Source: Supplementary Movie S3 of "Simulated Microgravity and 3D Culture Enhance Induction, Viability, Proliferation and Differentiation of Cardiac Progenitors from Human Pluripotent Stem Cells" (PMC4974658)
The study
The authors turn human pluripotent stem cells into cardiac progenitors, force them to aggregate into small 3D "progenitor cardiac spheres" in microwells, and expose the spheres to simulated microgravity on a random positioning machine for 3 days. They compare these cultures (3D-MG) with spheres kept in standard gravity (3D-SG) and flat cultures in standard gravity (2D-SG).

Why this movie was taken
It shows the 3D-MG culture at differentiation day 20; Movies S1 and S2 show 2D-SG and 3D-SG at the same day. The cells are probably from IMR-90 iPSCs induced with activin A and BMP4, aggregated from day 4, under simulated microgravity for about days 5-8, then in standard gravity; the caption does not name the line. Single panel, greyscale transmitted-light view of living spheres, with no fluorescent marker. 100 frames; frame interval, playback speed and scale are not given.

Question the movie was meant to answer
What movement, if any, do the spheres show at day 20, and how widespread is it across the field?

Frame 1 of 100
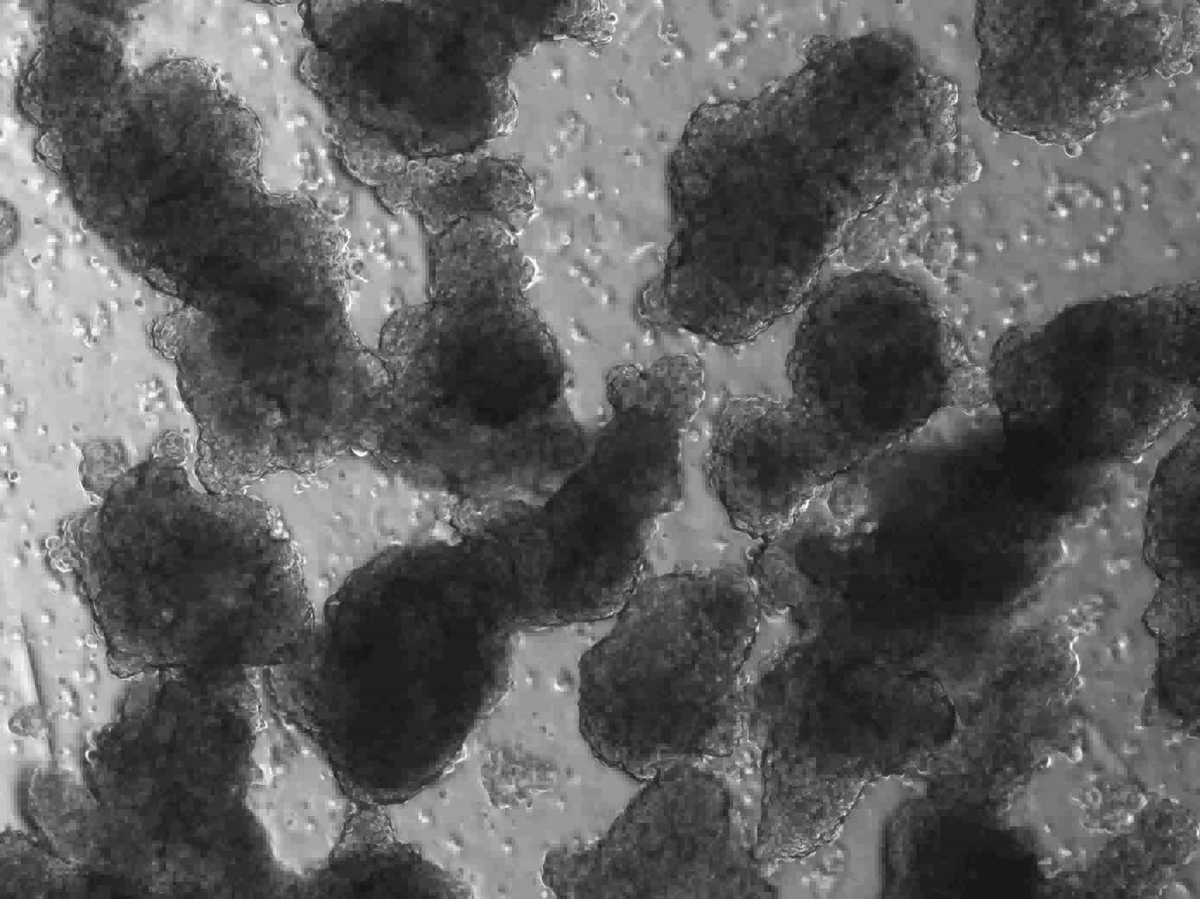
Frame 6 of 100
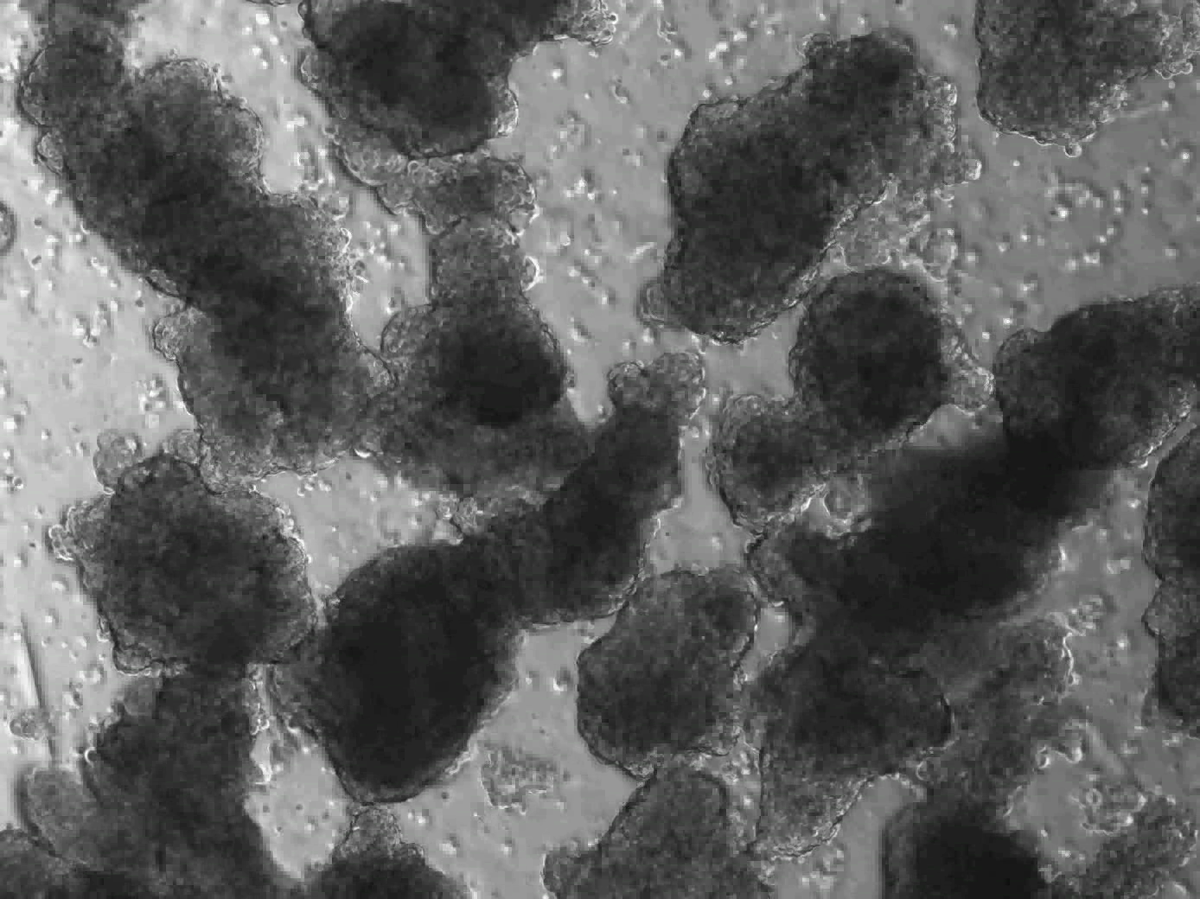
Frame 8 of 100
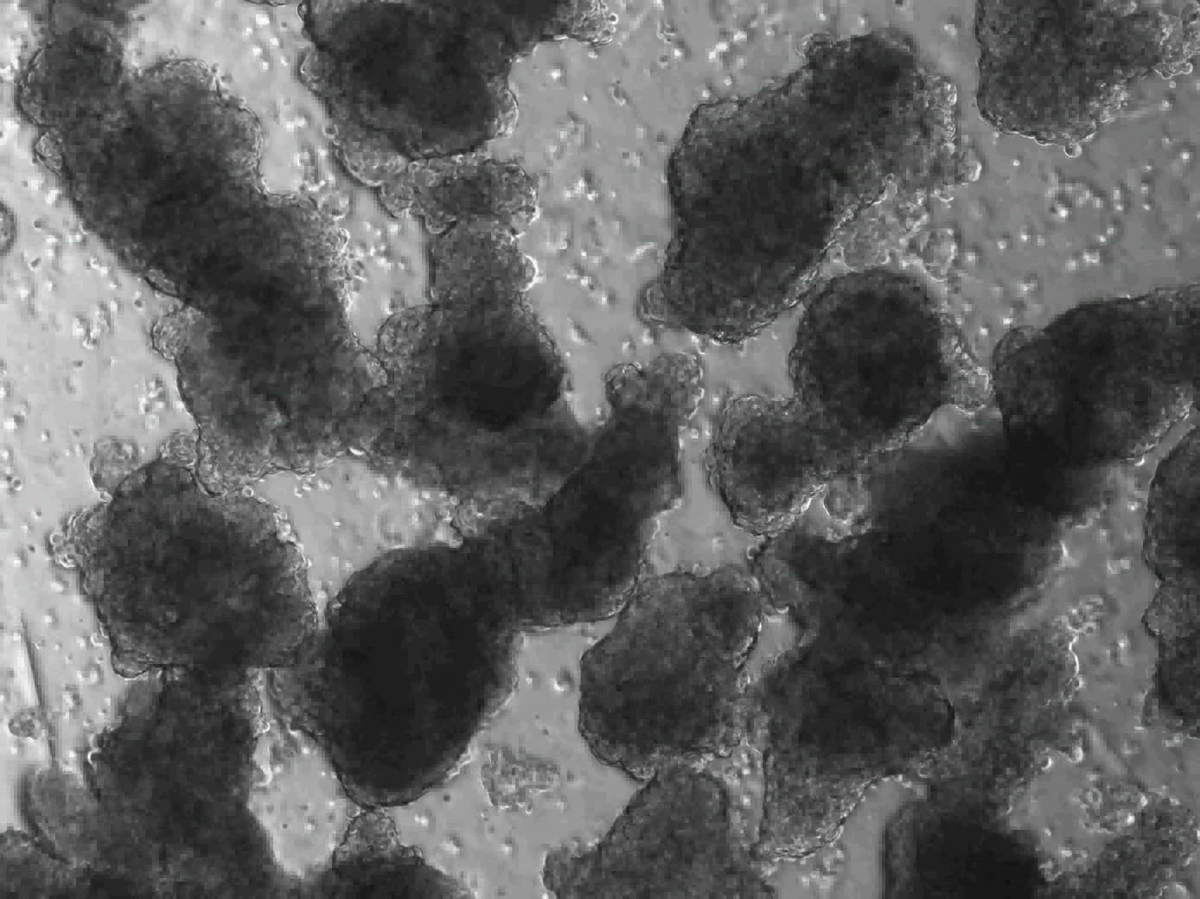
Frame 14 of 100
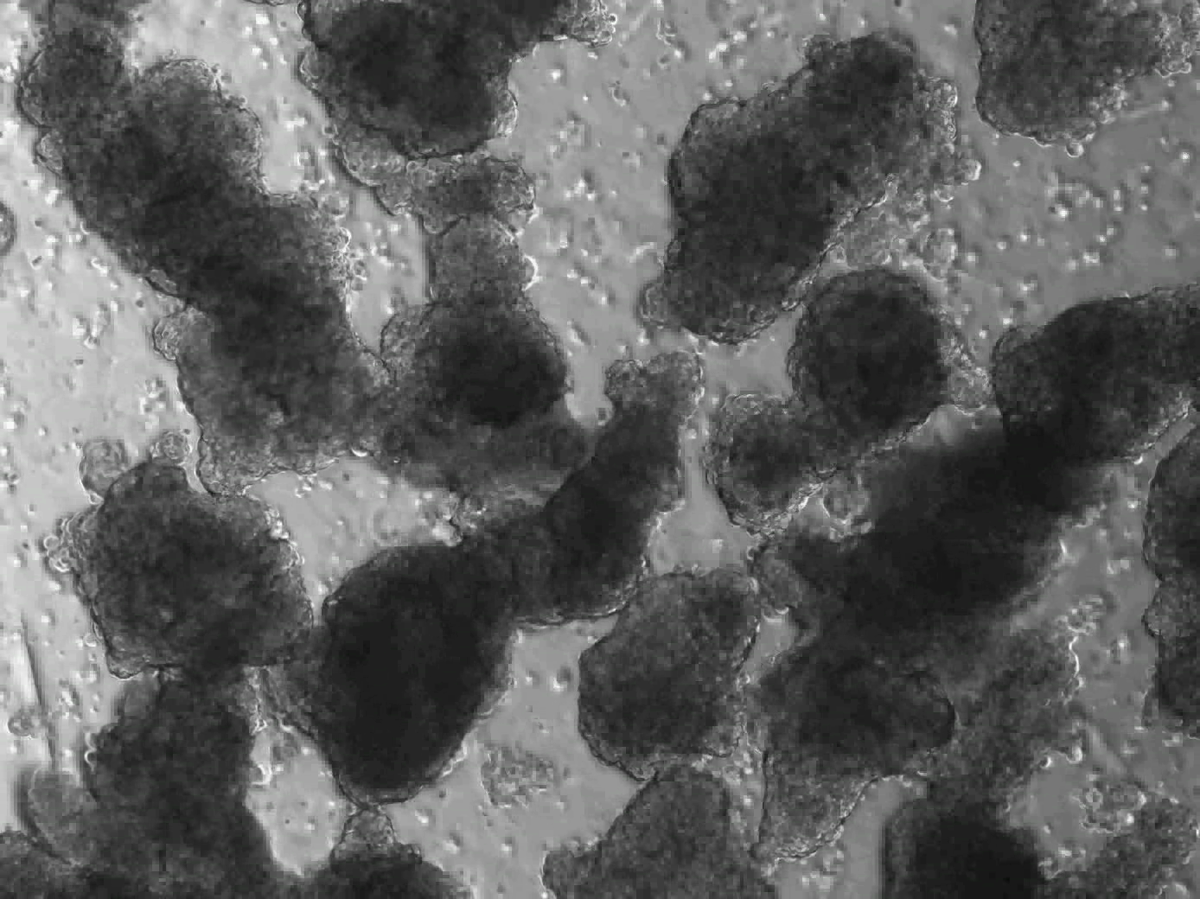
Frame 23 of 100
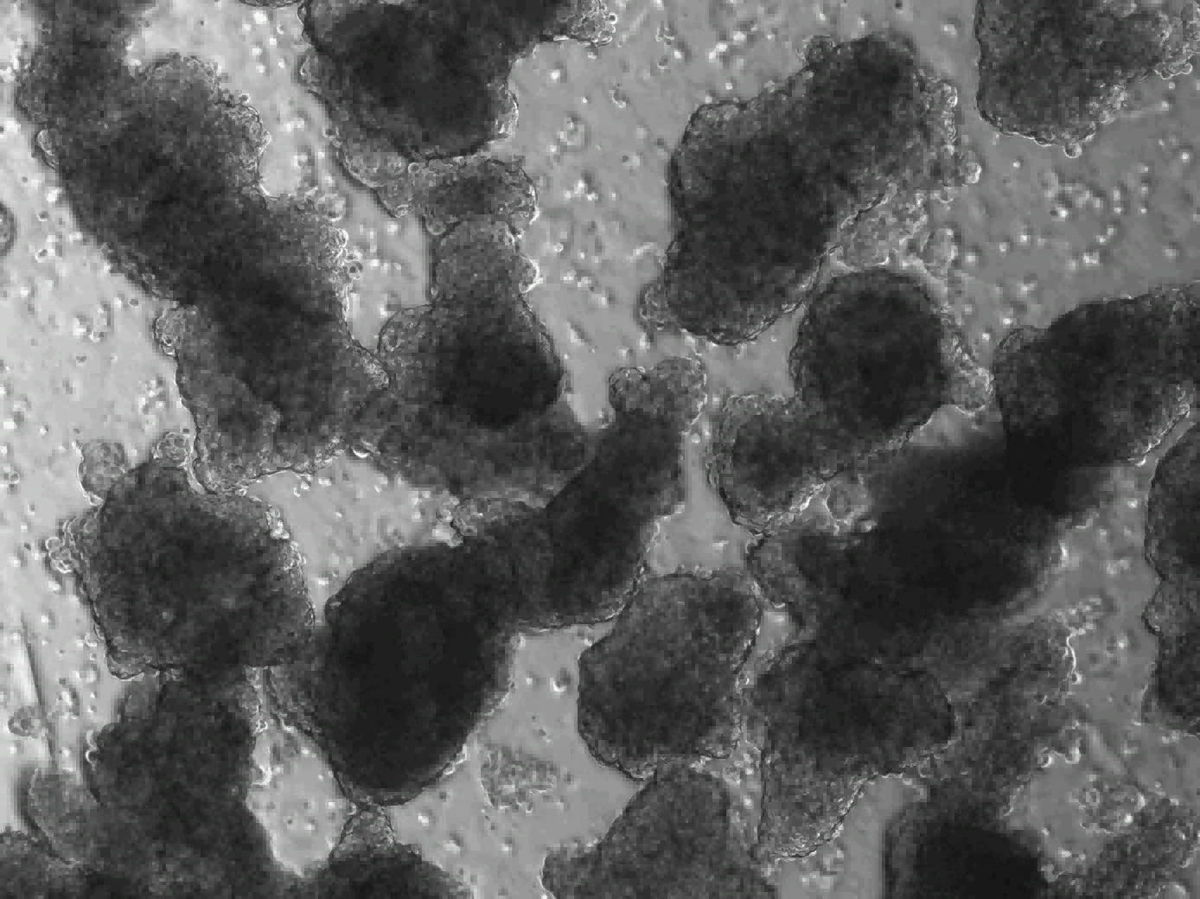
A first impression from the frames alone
The chain fires one burst of five contractions with silence on both sides. The chain contracts near frames 23, 35, 46, 57 and 68 at 11- to 12-frame spacing, then makes no beat of its own for about 32 frames. The notes stress the late pause, but they also report no chain beat before frame 22, although that stretch was long enough for one or two. The record thus fits a bounded burst better than a pacemaker that simply stopped. The intervals do not lengthen before the stop. Bursting is known in cultured cardiac tissue. Inference: intermittent re-entry, triggered activity, or a pacemaker alternating between active and quiet states.

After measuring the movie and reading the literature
A heart-cell aggregate beats five times, then rests
In one film of lab-grown human heart-cell clumps, one fused clump is still, beats exactly five times at a steady to slightly quickening pace, then goes still again while neighbouring clumps keep beating; the film is too short to show whether this ever recurs.

What decides between causes, electrical mapping and a long recording, cannot be done on this file. What can be seen is one train of five beats in one chain.

The upper-left aggregate is a fused chain of cardiac spheres. Its mid-width bulges by 2.4-3.1% near frames 23, 36, 47, 58 and 68, against quiet fluctuation of about 0.1%. A kymograph and a strain fit that removes passive translation and rotation give the same five. A filter shaped like the chain's own beat finds nothing above a tenth of a beat outside the train. A neighbour beats every 19.8-20.1 frames throughout, so the silence is not a file fault.

Intervals are 12.0, 11.3, 10.9 and 10.1 frames by one measure and 12.5, 11.1, 10.2 and 10.8 by another: steady to slightly quickening, not slowing to a stop. Silence lasts at least 1.9 intervals before and 3.1 after. The first reader's "one burst bounded by silence" is therefore right within the file; "bursting" as a recurring habit is untested.

On cause, the most likely reading is a focal source that switches on and off, at about even odds. Re-entry is less likely, because the chain falls nearly still in four of four gaps between beats, though silent paths could carry a wave. My first thought, that the upper end leads, failed: the lower end starts first or tied in four of five beats and the head in none, by mostly sub-frame margins. That end touches other aggregates. Four of five chain beats lie close to a neighbour's beat (3.5% of time shifts do as well), yet four other neighbour beats evoke nothing and lags change sign or run the wrong way. Outside drive and conduction block both stay open.

How wide is it? Of 7 boxes classified in this movie, only the chain shows such a train; 8 of 15 could not be classified. In the normal-gravity 3D movie, 5 of 20 boxes, perhaps three independent units, beat twice with silence on both sides, which slow irregular beating would also give. The single flat-culture field beats in step without pauses. Simulated microgravity is not implicated.

The passages and figures opened report that almost all spheres beat and plot mean rates and regular replated-cell traces; none describes intermittency. Bursts separated by pauses are described in rat heart-cell monolayers. This is one well-measured new case of a known kind, and a reminder that a short film can misclassify a sphere as beating or silent.

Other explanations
1. Conduction or exit block from a steadily firing hidden site. For: the pauses are about 2 and 3 intervals long; the chain leaves the frame at the top. Against: no partial or graded beat at either edge. Not testable here. About 20%.
2. Capture by neighbours. For: 4 of 5 chain onsets lie within 1.25 frames of a beat of the hexagonal (A) or large dark (B) aggregate, reached by 3.5% of time shifts (a test chosen after looking); the lower end, which adjoins neighbours, starts first or tied in 4 of 5; hourglass beats precede 2 of 5 chain beats by about 1.2-1.5 frames. Against: 4 A/B beats (5.4, 13.4, 81.4, 85.2) evoke nothing; a fifth (25.3) falls 4 frames after a chain beat; chain axial onset is level with or ahead of A/B by 0.0-1.2 frames, width lag runs -0.7 to +1.1; 3 of 5 hourglass beats (7.4, 69.7, 84.4) evoke nothing. Electrical delay is not resolved at this frame rate. About 18%.
3. Re-entry. For: abrupt start and stop; known with bursts in monolayers. Against: 4 of 4 inter-beat gaps are mechanically near quiet. Hidden paths and non-contracting tissue are not excluded. About 8%.
4. Passive tugging or file fault. Against: strain after removal of translation and rotation, and the regular neighbour. About 4%.

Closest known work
Nearest opened: PMC4452796 (passages), neonatal rat cardiomyocyte monolayers by video: pauses over 3 s and "occasional pauses between bursts of faster beats". Same: spontaneous bursts and pauses in cultured heart cells. Left as new: one example in a fused human stem-cell aggregate, with five beats timed; no new mechanism.
PMC21500 (Bub et al. 1998, bursting calcium rotors in myocyte monolayers): not openable, known only from its title in the reference list of PMC4452796; possibly closer on mechanism.
PMC8178324 (passages): beat-interval fluctuation in human ES cardiomyocyte clusters; no bursts in the passages returned.
PMC6773847 (keyword search): beat-rate variability; no match for burst, pause, arrest or irregular.
PMC6042741 (keyword search): no match for burst, intermittent or quiescent.

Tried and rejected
Rejected after testing: my first claim that the upper end leads every beat (section onsets). Corrected: an S2 aggregate first described as silent for 34 frames has a small same-direction dip near frame 9 (-0.5 against -2.9 px) and a strain bump there, so its silence is less secure. Automatic strain detection failed to classify 8 of 15 main-movie boxes, so no rate of intermittency across the field is given. ICA did not separate aggregates; tile differences and raw head displacement mix in neighbour pull; S2 strain-peak listing mixes active and passive motion. No fixed lag to A, B or hourglass. Frame rate unknown: S1's 8.2-frame period set equal to about 60/min would give about 8 frames/s and a 12 s film; inference only.

